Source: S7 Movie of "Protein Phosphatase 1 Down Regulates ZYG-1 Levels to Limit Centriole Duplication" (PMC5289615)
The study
The authors alter PP1 or its conserved regulators I-2 (SZY-2) and SDS-22 by mutation or RNAi, and test in early C. elegans embryos whether this affects centriole duplication. Normally each mother centriole makes one daughter per cell cycle, and each centrosome forms a spindle pole.

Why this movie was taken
It follows centrosomes through later divisions, including after the 4-cell stage, in an sds-22(bs9/tm5187) embryo, which carries a missense allele over a deletion allele. GFP::SPD-2 (green) marks centrosomes; SPD-2 is a component of both centrioles and the surrounding pericentriolar material (PCM). mCherry::histone (red) marks chromatin. Single panel, two-colour merge, live spinning disk confocal time-lapse. The printed clock runs from 00:00 to 42:00, apparently min:s, over 43 frames (about 1 min per frame). The exact stage at 00:00, the temperature and the scale are not stated; there is no scale bar.

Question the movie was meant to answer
How do the number, GFP::SPD-2 signal and spindle association of centrosomes behave over successive divisions in this mutant?

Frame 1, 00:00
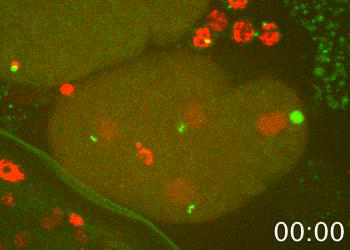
This is an early C. elegans embryo, apparently lying among maternal tissue, since germline-like nuclei sit beside it and its neighbour contains compact chromatin with an SPD-2 focus, probably from sperm. Normally, each mother centriole builds one daughter per cycle, SPD-2 helps recruit PCM before mitosis, and two centrosomes make a bipolar spindle; PCM is then shed and the centrioles separate, ready to duplicate again. SDS-22 regulates PP1, so the movie tests whether this one-to-one copying and PCM control hold when SDS-22 is compromised.

The embryo's cells are out of step. Three nuclei hold diffuse, decondensed histone, each beside a small SPD-2 cluster resolving into two or more foci, as expected when PCM has been shed after mitosis. The nucleus in the bulging end cell is oblong, with stronger histone signal, one large SPD-2 ball and a cleavage groove beside it, so this cell is probably the last to leave mitosis and has yet to shed the PCM of the single pole it inherited.

This could be a four-cell embryo. The compact, arc-shaped chromatin among the nuclei is most likely the second polar body: in another embryo of this genotype (S6 Movie) a similarly bright, lobed body moves over the anterior cells. Three similar nuclei around unsegregated chromatin could also be products of a multipolar AB division. Membranes are unlabelled, so this frame cannot decide, and foci cannot be equated with centriole number.

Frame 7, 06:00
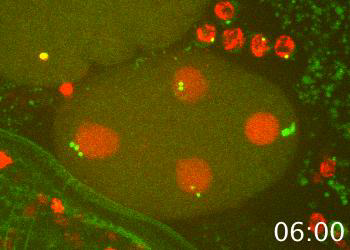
The cells are moving through early interphase together: all four nuclei swell and accumulate histone, probably as nuclear import resumes and they prepare for the next S phase. The end cell finishes its exit from mitosis: its nucleus rounds up while its single SPD-2 ball loosens and breaks into stretched pieces, typical of PCM disassembly under microtubule pulling (in one-cell embryos PP2A and cortical pulling do this together, PMC5829501). The groove beside this cell also relaxes. One ball is what a single daughter should inherit, so nothing here points to an abnormal exit.

With PCM shed elsewhere, the remaining foci are more likely to mark centrioles. Two nuclei each keep a pair, as normal inheritance predicts, but the cell at the opposite end resolves three foci that persist from about 04:00. That hints at an extra centriole, although a PCM remnant could look the same.

The compact chromatin shrinks and dims to a trace by 06:00 but never spreads into a fifth nucleus. Staying condensed while it fades suggests that it left the focal plane, as a polar body moving over the embryo would.

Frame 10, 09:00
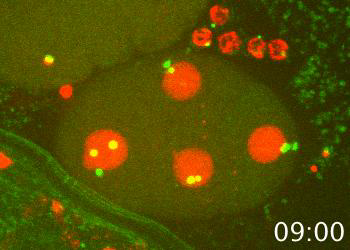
The embryo is now moving toward its next mitosis, with its centrosomes rebuilding PCM. In three cells the small SPD-2 foci grow and brighten, most clearly by 09:00, while the nuclei swell and gain histone. Chromatin is still diffuse and the nuclei look intact, so this is probably S phase to very early prophase.

The cell at the end opposite the lagging cell gives the strongest result. Its three foci become similar-sized bodies and spread around the nucleus, two over it and one at its edge. A PCM remnant should fade, so recruitment at all three favours an extra centriole. Overduplication or an earlier unequal inheritance could explain it, and three poles could make a multipolar spindle. The nucleus was drawn toward the foci at 07:00, then rounded, suggesting microtubule or dynein pulling.

The two middle nuclei each still show a close pair. The lagging cell keeps a lumpy SPD-2 cluster beside its nucleus, so its PCM has not fully dispersed and its centriole number remains unknown.

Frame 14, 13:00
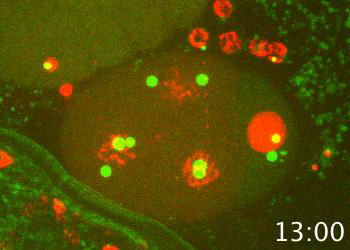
Three cells now enter mitosis, and the end cell takes its extra centrosome in with it. Nuclear envelopes break down in this cell and one middle cell by 12:00, and in the other by 13:00: diffuse histone gives way to faint chromosome clumps and their cytoplasm gains histone signal as unbound nuclear histone escapes.

This order and the rhomboid layout fit ABa and ABp, then EMS, with P2 last. They favour a four-cell embryo over my earlier alternative of a multipolar AB division.

In the presumptive ABa, all three SPD-2 bodies mature into large PCM balls. Two draw together over the chromatin while the third stays opposite, so they may share a pole or form a tripolar spindle. EMS puts its two centrosomes on opposite sides of its nucleus. ABp's pair overlaps within a chromatin ring, either a spindle seen end-on or failed separation.

P2 keeps an intact nucleus, but its cluster resolves into two growing centrosomes beside small, probably leftover, PCM fragments.

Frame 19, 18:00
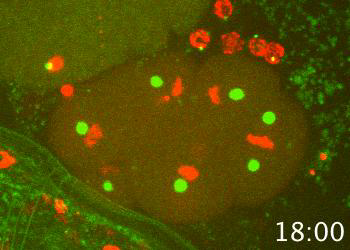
The embryo now commits to chromosome segregation, and the cell with the extra centrosome divides alongside its neighbours. EMS does it normally: it aligns a tight plate by 15:00, separates its sister chromatids at 16:00, and starts to furrow over its midzone by 18:00. Its centrosomes elongate, probably as cortical forces pull on PCM about to come apart. A small chromatin piece appears beside one set at 18:00, toward the pole rather than in the midzone, and a faint trace lay farther inside the embryo a minute earlier; that suits a separate body, such as the polar body, moving into focus better than a lagging chromosome.

ABa's two clustered SPD-2 bodies resolve as only one by 16:00, and its chromatin splits between that side and the lone third pole. The extra centrosome may therefore share a pole, although a third pole out of plane is possible: the smaller of the clustered bodies had been shrinking since 14:00. The lone pole's chromatin is fainter, from unequal segregation or defocus.

ABp's stacked centrosomes shift apart, and a second, blurred chromatin set appears at 17:00, which favours a tilted bipolar spindle over failed separation.

P2 breaks down its envelope around 15:00–16:00 and forms a metaphase plate between two centrosomes, so its slow PCM dispersal did not prevent bipolarity.

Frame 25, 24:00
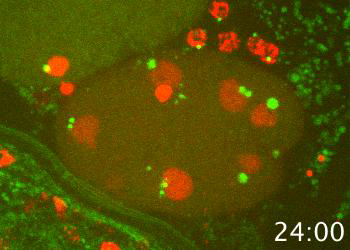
The embryo leaves mitosis and dismantles its PCM, which exposes how many foci each daughter inherits. ABa's focused daughter releases two foci from its shrinking ball by 23:00–24:00. That looks like one normal inheritance, so it weakens my shared-pole idea, although foci could overlap or the extra centrosome could lie out of plane. The lone pole's SPD-2 breaks up and disappears from view. EMS's daughter nearer P2 also resolves a pair after its PCM stretches, probably under cortical pulling. EMS's other daughter keeps a shrinking ball at its own pole, but stretched SPD-2 fragments also appear on the opposite side of its nucleus from about 20:00, so they may not come from that pole. ABp's lower daughter shows two close foci plus a faint, distant one, drifting in from the region between ABa and ABp: either a fragment or a stray centriole.

P2 enters anaphase at 19:00 and its daughters re-form nuclei by 22:00–23:00. Both keep compact SPD-2, one still a large ball, so disassembly again comes last here; a small extra body nearby, faint at 19:00 and bright by 21:00, has no clear origin.

A dense chromatin body beside EMS's other daughter stays compact while that nucleus decondenses. It is probably the polar body now in focus, since it outshines both EMS sets and has a knobbed shape like the arc seen at 00:00.

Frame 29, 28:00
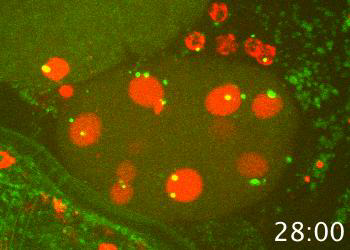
The embryo moves into the next interphase, and stripping away PCM reveals surplus SPD-2 foci in EMS's daughter farther from P2. Its nucleus swells while two foci settle on one side. The fragments on the other side, instead of vanishing, tighten into two small foci by 27:00–28:00, so four now surround one nucleus. Extra centrioles are possible, but late PCM fragments remain an alternative. The dense body loses its distinct outline by 27:00 and a nuclear lobe appears at 28:00. That fits overlap, or a swallowed polar body whose histones are dispersing (normally about 10 min after uptake, PMC11581207), as well as late-decondensing chromatin.

EMS's P2-side daughter and the visible ABa daughter each keep two foci that move apart, as normal inheritance predicts; a third small focus in the former at 27:00 is nearly gone a minute later. ABp's daughter also keeps two, while its distant focus dims but stays detectable. ABa's daughter forms a lobed nucleus, so its chromosomes may have decondensed in separate groups.

Near it, two small, dim nuclei appear beside shared SPD-2 foci, possibly a split nucleus from ABa's lone-pole side, or two neighbours. A fainter nucleus seems to lie deeper beside them, perhaps ABp's other daughter or a third ABa product.

P2's daughters again lag: their PCM only now deforms and fragments, about 12 min after P2's envelope broke down, while the isolated focus nearby persists.

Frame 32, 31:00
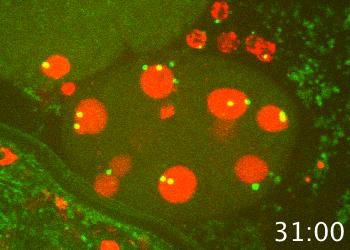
The embryo is still in interphase, with nuclei intact and chromatin diffuse, and the surplus foci of EMS's daughter farther from P2 persist. By 31:00 four compact SPD-2 bodies spread around one side of its nucleus, the fourth somewhat weaker, where PCM debris should have faded. This favours extra centrioles, though only mitotic maturation would show that each can build a pole. The lobe on this nucleus stretches, then stands apart as a small dense body while the nucleus rounds up. It was probably a separate body, perhaps the suspected polar body, overlapping the nucleus, although a pinched-off micronucleus is possible.

Near ABa's visible daughter, the two dim nuclei move as a unit with one SPD-2 body at their junction, which supports a split nucleus in one cell.

P2's daughters catch up: histone signal rises and the stretched PCM compacts. The isolated focus dims and drifts toward the lower nucleus beside another faint fragment, as shed PCM or a weak centriole might. EMS's P2-side daughter and the visible ABa daughter each keep two clear foci. ABp's daughter shows more: its weak focus brightens beside one of the main pair at 30:00, which argues against simple fading debris, and is no longer resolved at 31:00.

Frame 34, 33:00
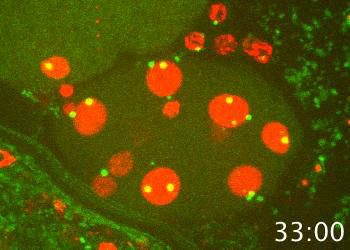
The embryo is moving toward its next division: centrosomes recruit SPD-2 and separate while nuclei stay round with diffuse chromatin, so this is probably late S phase to early prophase. ABp's visible daughter grows two centrosomes that move apart across the nucleus, while a weak third focus lies at a distance from them and does not grow with them. ABa's visible daughter also separates its pair.

Maturation tests the surplus foci of EMS's daughter farther from P2, and they respond unequally: two brighten, one stays smaller, and a faint fourth shifts between the nucleus and the dense body. Two normal centrosomes plus weak extras, or leftover PCM, would fit. That dense body rounds and smooths beside the focus. A micronucleus would do this as it imports histone, but so would a swallowed polar body after its membrane breaks (PMC11581207), so its identity stays open.

EMS's P2-side daughter shows a third, smaller focus at 33:00, possibly just entering focus. P2's lower daughter gathers two or three SPD-2 bodies at its nucleus. The split nucleus keeps one growing body at its junction. A small chromatin body touches ABa's daughter where its nucleus bulged a minute earlier: either a lobe of that nucleus or a micronucleus.

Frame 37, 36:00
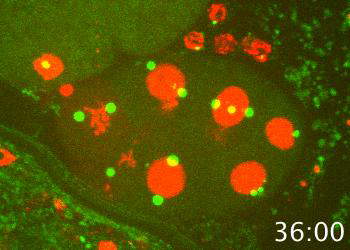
The embryo enters mitosis again from ABa's side, and centrosome maturation now separates real poles from surplus foci. The split nucleus breaks down first, by 35:00. Both halves do so together around one large SPD-2 body, supporting one shared cytoplasm and a possible monopolar spindle, unless a second pole is out of plane. ABa's visible daughter follows at 36:00, with condensed chromosomes beside two large centrosomes. Its small chromatin body was again only a bulge of the nucleus at 35:00, so it was probably a lobe rather than a micronucleus.

In EMS's daughter farther from P2, two bodies mature on opposite sides while the others fade from view. Those extras were probably PCM remnants or weakly recruiting centrioles, contrary to my 31:00 preference. The sister does the opposite: its third focus enlarges by 36:00, nearly matching the two at the nuclear edges, which favours an extra centrosome and risks a tripolar spindle.

ABp's visible daughter sets up two opposed poles, and its weak third focus stays small, so it too recruits little PCM. P2's daughters lag, the lower one still holding small, clustered foci.

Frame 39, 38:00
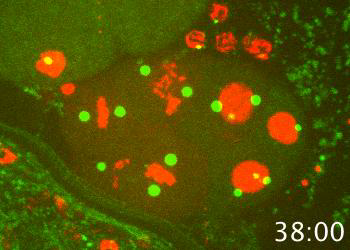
The embryo's mitotic wave spreads from the AB daughters to EMS's, and bipolar cells build spindles quickly. ABp's visible daughter loses its envelope by 37:00 and aligns a plate between two large centrosomes by 38:00, as ABa's daughter does. The split nucleus fails to: its chromatin stays in two clumps on one side of a single smaller SPD-2 body, which strengthens the monopolar reading, barring a hidden pole.

EMS's daughter farther from P2 breaks down next, with two opposed poles. Its dense body detaches as a smooth sphere at 37:00, then becomes an irregular clump as the main chromosomes condense. Shared mitotic timing favours a micronucleus in this cell over a polar body.

In its sister, the third focus shrinks and dims while the flanking two grow, so my tripolar prediction weakens; it may be losing PCM or leaving focus. P2's lower daughter, still in interphase or prophase, spreads its cluster into about four foci, then three, two growing at the nuclear edge. Extra centrioles are possible, but so are PCM fragments.

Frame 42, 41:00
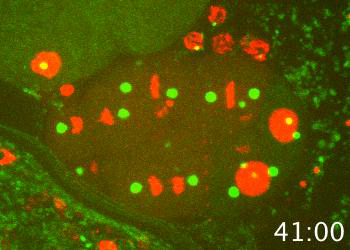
The embryo's mitotic wave carries the AB daughters into anaphase and EMS's daughters into metaphase. ABa's visible daughter separates its chromatids by 40:00 and ABp's by 41:00, while a faint plate below focus also splits, probably another AB-lineage cell.

EMS's P2-side daughter breaks down at 39:00 with its third SPD-2 focus still bright, so that focus had not simply lost its PCM as I suggested. Chromatin briefly bulges toward it, then tightens by 41:00 into one plate between the two large poles. The small focus sits off-axis near one of them, a likely extra centrosome too weak to hold a third pole. In its sister, the micronucleus-like chromatin stays beside one pole, off the plate, at risk of mis-segregation.

The split nucleus's chromatin gathers, then separates into two masses at 40:00; this argues against my monopolar reading and for a hidden second pole.

P2's lower daughter matures two centrosomes and keeps two weaker foci; the other resolves a separating pair.

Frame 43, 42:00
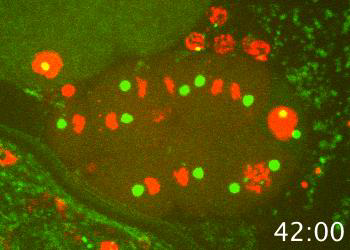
The embryo's mitotic wave now carries both EMS daughters through anaphase onset and reaches the P2 lineage. Each EMS daughter parts its chromatids into two sets between two large SPD-2 poles, so the P2-side cell's extra focus did not create a visible third chromosome set. That small focus is no longer resolved; it may have merged with a pole, lost PCM or left focus. In its sister, faint chromatin stays off the spindle, joining neither set, which strengthens the mis-segregation risk.

P2's lower daughter breaks down its envelope within a minute, exposing condensed chromosomes between two large centrosomes, with two weak SPD-2 foci still among them. These could be extra centrioles recruiting little PCM, or PCM fragments; the movie ends before the spindle can test them. Its sister keeps an intact nucleus and a smaller separating pair. Wild-type C divides before P3, so these are probably C and P3 respectively.

The split-nucleus cell's outcome remains unresolved.

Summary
In these cells, centrosomes gather SPD-2-containing PCM before mitosis, organise spindle poles, then shed PCM, normally leaving two centrioles per daughter. Here an apparent four-cell embryo (identities inferred from layout and timing) passes through this cycle almost twice. From 00:00 to 09:00, P2 finishes leaving mitosis, nuclei swell and small foci regain SPD-2. Presumptive ABa matures three large bodies by 13:00, while EMS and, later, P2 form bipolar spindles; ABp's tilted spindle is probably bipolar. ABa's chromatin splits by 18:00, but how the third body is inherited remains unclear.

From about 19:00 to 31:00, PCM is stripped away, last in P2's daughters. Most visible daughters show two main foci, but an EMS daughter shows four at 28:00, ABp's daughter keeps a weak third one, and two small joined nuclei appear near ABa's daughter. As mitosis returns from 33:00, surplus foci mature unequally. By 42:00, visible AB and EMS daughters segregate chromosomes between two large poles, probable C has just broken down its nucleus, and probable P3 remains intact.

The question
The movie answers partly. Centrosome number is abnormal in at least one cell: ABa carries three SPD-2 bodies that all mature (09:00–13:00), strong evidence for an extra centrosome, although not of when it arose. Another embryo of this genotype (S6 Movie) agrees: ABa and ABp each hold three foci and P2 four at the four-cell stage. A tripolar spindle was not established. Later surplus foci in ABp's daughter (30:00–36:00), EMS's daughters (28:00–41:00) and probable C (38:00–42:00) recruit less SPD-2 than the main poles and could be centrioles or PCM fragments. Most spindles resolved are bipolar, with similar large SPD-2 bodies (42:00), so the defect is incomplete. One focal view, no centriole-specific marker and no matched wild-type SPD-2 movie prevent counting centrioles, judging absolute SPD-2 levels or assigning the cause to SDS-22 loss. Other work shows that SDS-22 loss lowers PP1 protein levels in these embryos (PMC12714725), a plausible route.

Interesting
1. Surplus foci rarely become dominant poles. ABa's three bodies matured, whereas the third focus in EMS's P2-side daughter stayed weaker (36:00–41:00) and ABp's stayed very weak. Extra centrioles may compete poorly for PCM, or some foci may be debris. Confidence is low to moderate; SAS-4 or SAS-6 labelling with full z-stacks would distinguish these.

2. Chromatin appears outside the main nuclei: the joined small nuclei near ABa's daughter (28:00), whose own nucleus is lobed, and the off-spindle chromatin in EMS's daughter (36:00–42:00). The former could follow ABa's abnormal division. The latter first appears as a dense body brighter than EMS's chromosomes (19:00), like the second polar body, which blastomeres normally engulf and digest (PMC11581207); yet it condenses with its cell at 38:00, as a micronucleus would. Confidence is moderate for the split nucleus and low for either cause; lamin, membrane and tubulin markers would help.

3. P2 and its daughters keep compact PCM after other cells have shed theirs (00:00, 28:00), at 28:00 about 12 min after P2's envelope broke down. Late P-lineage division is normal, so this may largely reflect cycle timing. In one-cell embryos PCM is normally gone 8–10 min after envelope breakdown, and weakening PP2A and cortical pulling lets about a quarter persist (PMC5829501); a PP1 role here is only a guess. The lag is clear, its cause uncertain; SPD-2 decay aligned to anaphase in wild-type and rescued embryos would test it.

